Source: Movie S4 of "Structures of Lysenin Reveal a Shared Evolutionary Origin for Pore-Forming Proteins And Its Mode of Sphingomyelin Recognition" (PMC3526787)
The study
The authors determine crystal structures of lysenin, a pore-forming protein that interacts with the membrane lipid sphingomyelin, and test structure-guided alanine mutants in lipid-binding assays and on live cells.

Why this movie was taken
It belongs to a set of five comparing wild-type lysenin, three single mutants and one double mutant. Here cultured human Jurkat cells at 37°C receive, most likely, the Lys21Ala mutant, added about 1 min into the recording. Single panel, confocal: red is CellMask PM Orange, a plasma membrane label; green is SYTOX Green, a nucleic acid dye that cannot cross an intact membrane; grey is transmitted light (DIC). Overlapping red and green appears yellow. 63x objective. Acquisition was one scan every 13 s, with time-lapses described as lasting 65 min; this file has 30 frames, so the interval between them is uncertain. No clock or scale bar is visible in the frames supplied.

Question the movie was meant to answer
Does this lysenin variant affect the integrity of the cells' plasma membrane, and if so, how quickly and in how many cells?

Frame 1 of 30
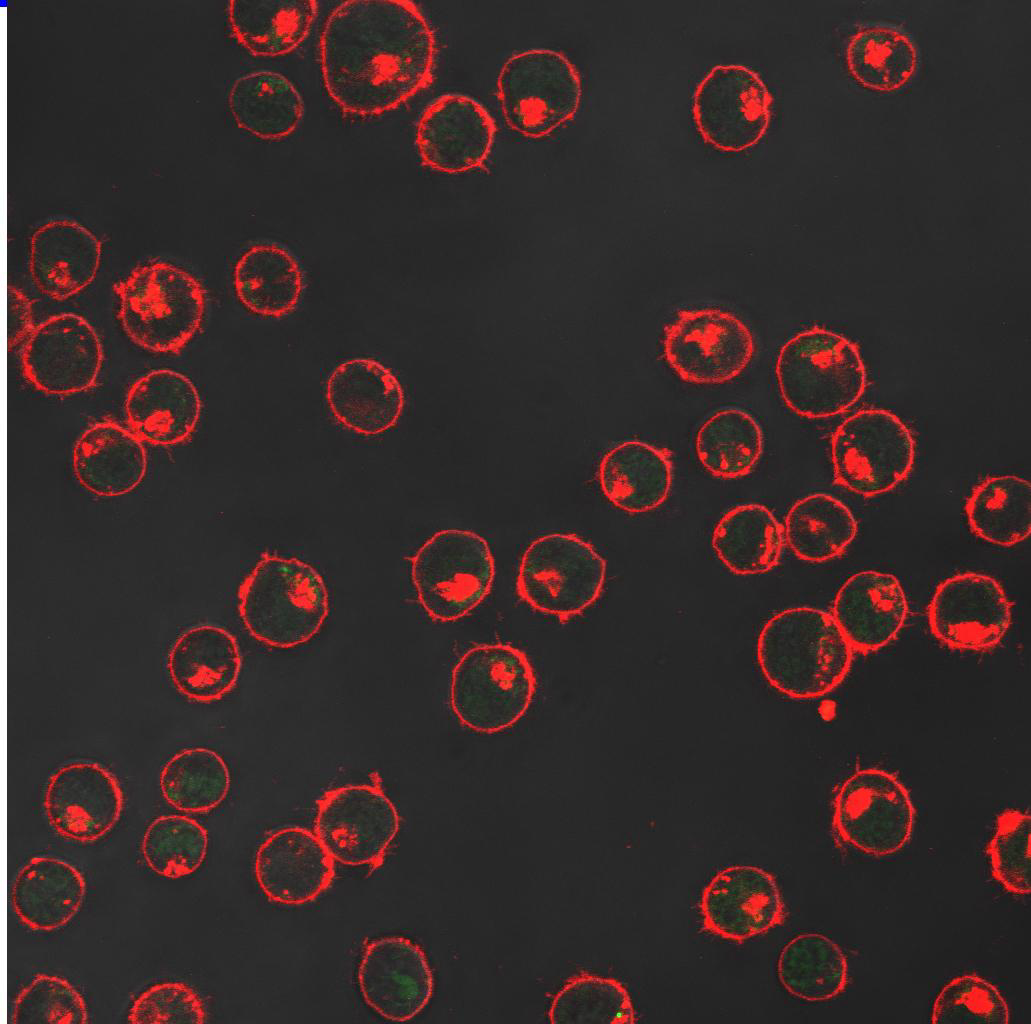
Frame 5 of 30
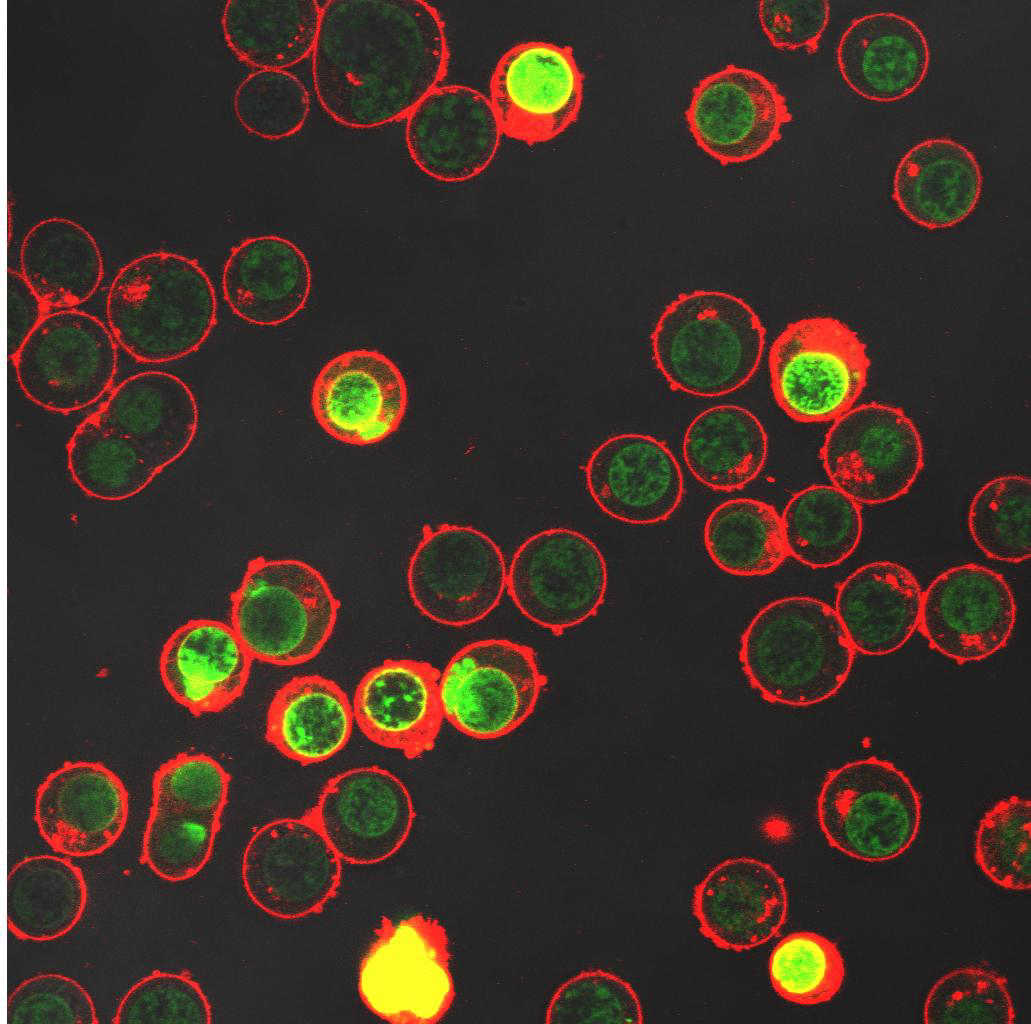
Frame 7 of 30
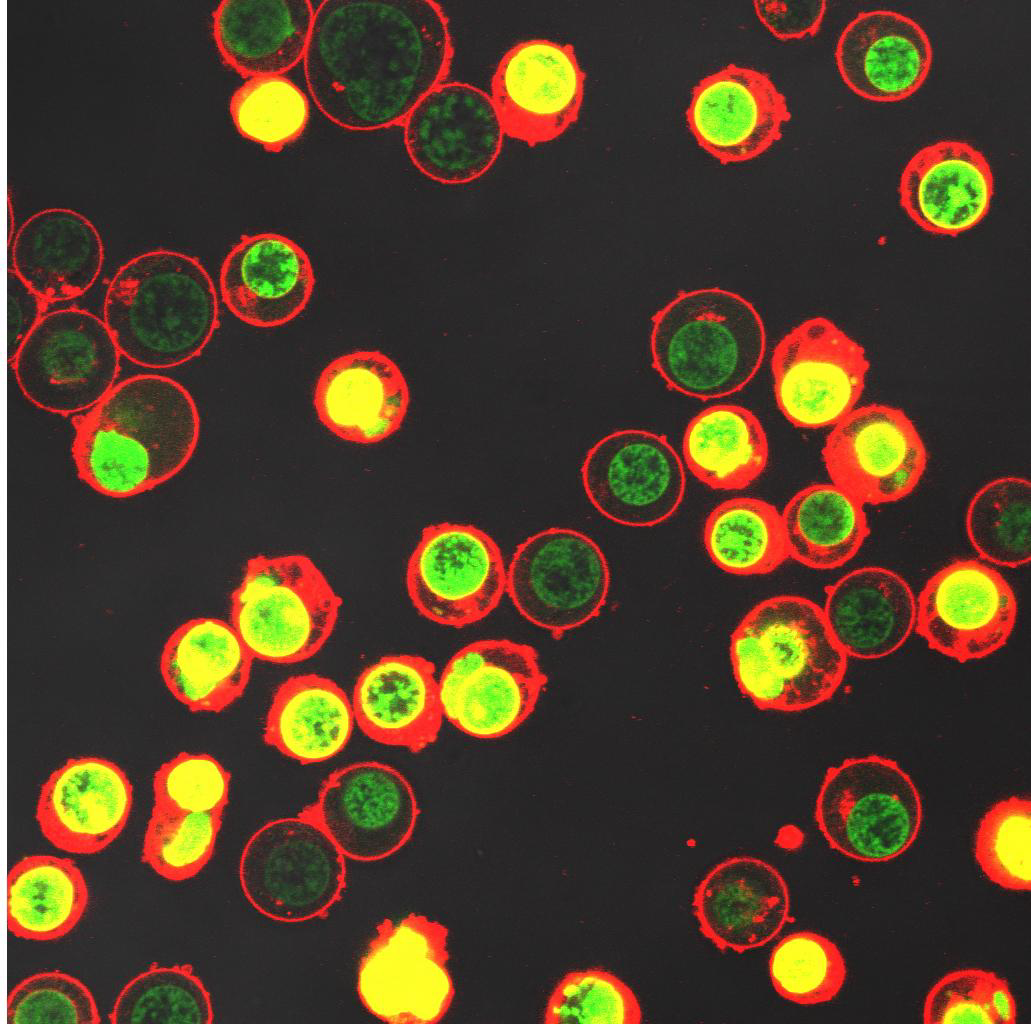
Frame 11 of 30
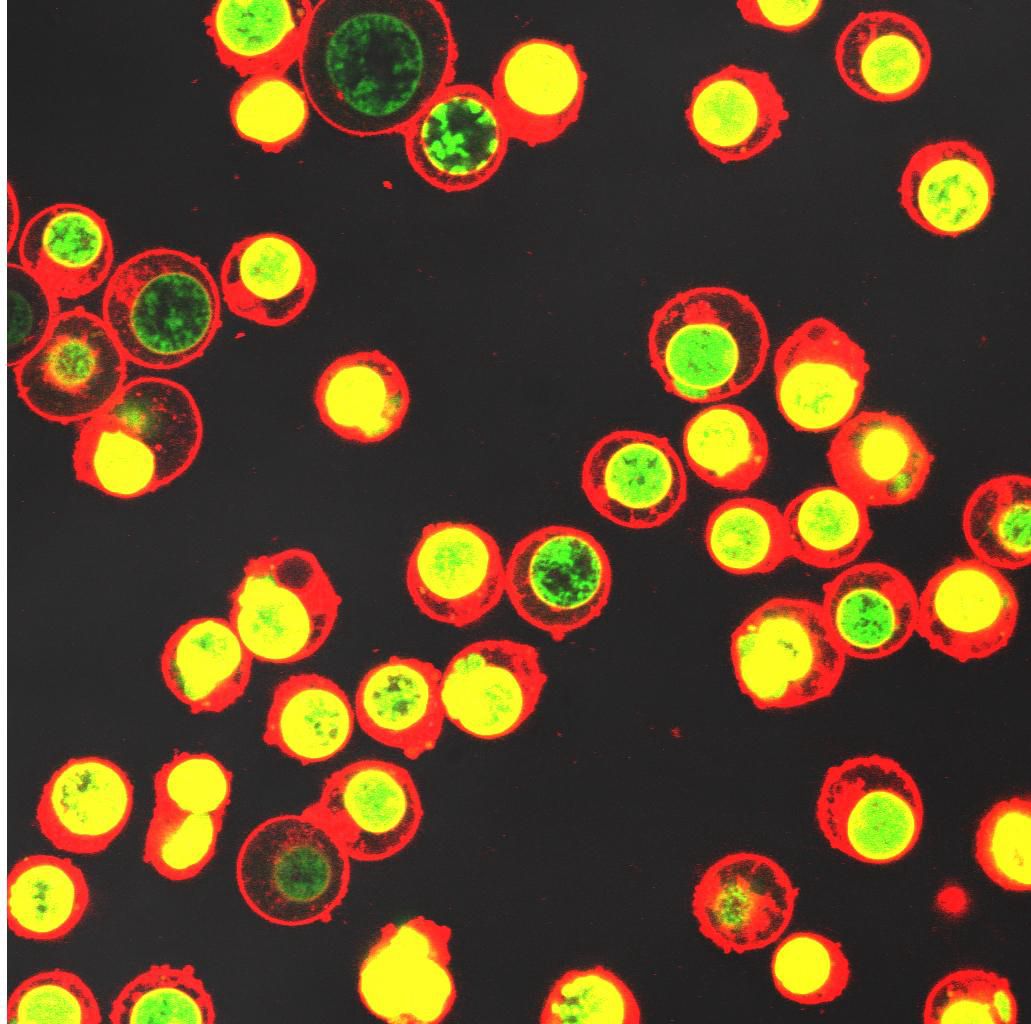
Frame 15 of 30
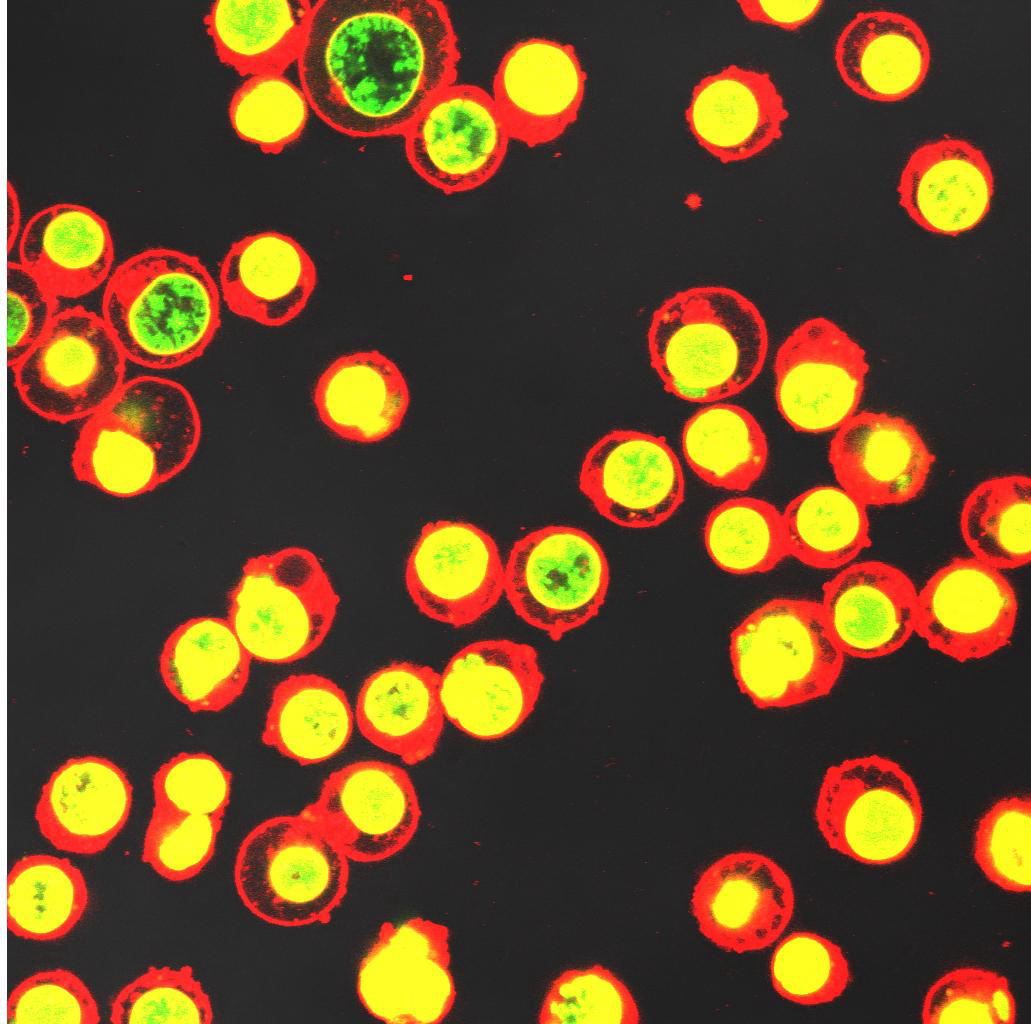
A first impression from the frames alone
Neighbouring cells merge into a shared body before strong SYTOX entry. Seen: at frame 3 each partner has its own complete CellMask outline. At frame 4 the partition is gone in both pairs and the nuclei are still dim. The left-cluster pair then loses its waist and rounds up by frame 6, before its in-focus nucleus fills at frame 7. In the lower pair both nuclei brighten in the same interval, as expected if they share one cytoplasm. Known: lysenin binds sphingomyelin and can insert pores; cell-cell merger is not the expected readout. Inference: either swelling, toxin-laden membranes in tight contact fuse, or recently divided sisters reopen a residual intercellular bridge. Many other touching pairs do not merge, which favours the sister-bridge explanation or a special kind of contact.

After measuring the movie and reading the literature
Toxin-treated touching cells merge into one
After weakened versions of an earthworm pore-forming toxin are added, 4 of 43 touching pairs of human T cells lose the wall between them and become one two-nucleus body before their membranes let in a DNA dye; the pairs look like recently divided sisters, but that was not tested.

What was not tested comes first. There is no midbody label, preceding mitosis, cytosolic tracer, z-stack or toxin-free swelling control, so neither sisterhood nor mechanism is shown.

What is seen is clear. In this movie 2 of 11 touching pairs become single bodies. At frame 3 each partner has a complete outline; at frame 4 the partition is gone and the nuclei are still dim. Contact signal drops from 216 to 21 and 195 to 8, while the other nine pairs keep at least 142. The merged outlines have about the summed area, and drift is negligible at that step. One pair of 9 merges in Glu128Ala and one of 23 in Gln117Ala: 4 of 43 in all. The Glu128Ala pair loses 15% of its area, and the Gln117Ala contact only falls to 65-72, so those are somewhat less clean.

Wild type gives 0 of 6 and the double mutant 0 of 13. At a rate of 4 in 43 that could be chance, so I do not claim the merger needs a particular variant.

Which pairs merge is not random. Compared with 34 other touching pairs, the four are better matched in size (p = 0.0008), smaller (p = 0.0016) and higher in green (p = 0.001). These are post hoc tests on four events, but they fit recently divided sisters, and three pairs show a red patch at the contact. Against this, two small, matched pairs stayed separate; one, seen closely, took up dye one cell after the other. One merging pair is of average size, and another shows a gap in frame 1.

Cells swell in the three single-mutant movies and not in the double mutant. Yet merging cells swell no more than others (1.04-1.19 against a median of 1.10). Swelling may permit the merger but does not select it. Reopening of a sister bridge is the best reading, about 60%; fusion of touching cells, including sisters after abscission, is the main rival.

The paper's text and supplement do not mention it, although Fig. 4B and 4C display merged pairs. The nearest paper opened shows suspended sister cells keeping bridges for hours, with regression only at earlier stages. Merger after toxin addition is what is left as new. Frame interval, 13 or about 65 s, is unresolved.

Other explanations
1. Toxin- or tension-driven fusion of separate touching cells, sisters or not (about 28%). For: complete outlines at frame 3; no bridge is visible in the lower pair; lysenin binds membrane sphingomyelin (established). Against: 39 of 43 touching pairs in the same movies do not merge; merging partners are size-matched. Fusion of sisters after abscission would give the same size match and is not excluded.
2. Partition out of focus or overlap (about 4%). Against: two bodies become one outline with roughly summed area, no partition seen before SYTOX entry. For: Glu128Ala area drops 15%, one nucleus leaves the plane in two pairs.
3. Pairs never truly separate (telophase or binucleate, about 6%). Such cells in mmc7 and mmc8 are single outlines from the start, unlike the four pairs.
4. Mixing or dilution alone (about 2%). Methods give one procedure; the double mutant neither swells nor merges, 0 of 13, though 0 of 13 is weak for merging.

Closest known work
Nearest opened: PMC5823655. Suspended fibroblast sisters keep an unabscised bridge for hours; furrow regression to binucleate cells is limited to earlier stages. Same: persistent bridges, regression. Differs: no toxin or swelling; late bridges resist regression. Left as new: apparent merger of late, already rounded pairs after toxin addition, in a transformed T-cell line, within one or two frames.
PMC9730121 (opened): review; late bridge regression after myosin inhibition, and membrane tension affects abscission. Differs: no swelling-driven reopening in the passages read.
PMC7914786 (opened): lysenin on monocytic cells; no merging in passages found.
PMC8778525 (not opened; abstract): alpha-hemolysin swells red cells before lysis.
PMC11026109 (not opened; abstract): osmotic pressure and electrofusion.
PMC3526787: source, read in passages.

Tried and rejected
Earlier draft compared sizes with random pairs; replaced by comparison with touching pairs. Earlier claim that impaired mutants specifically reveal merging was dropped: 0 of 19 in wild type and double mutant is compatible with the same rate. Extra swelling of merging pairs was tested and not found. Drift does not explain the loss of the partition. A low Gln117Ala contact near (620,567) was a label covering several cells, and was excluded along with other oversized or filled labels; this filter cut 27 listed pairs to 23. The binucleate Gln117Ala body was one outline from frame 1. Two-lobed wild-type cells were blebs. In the double mutant a late-mitotic cell stays one outline.

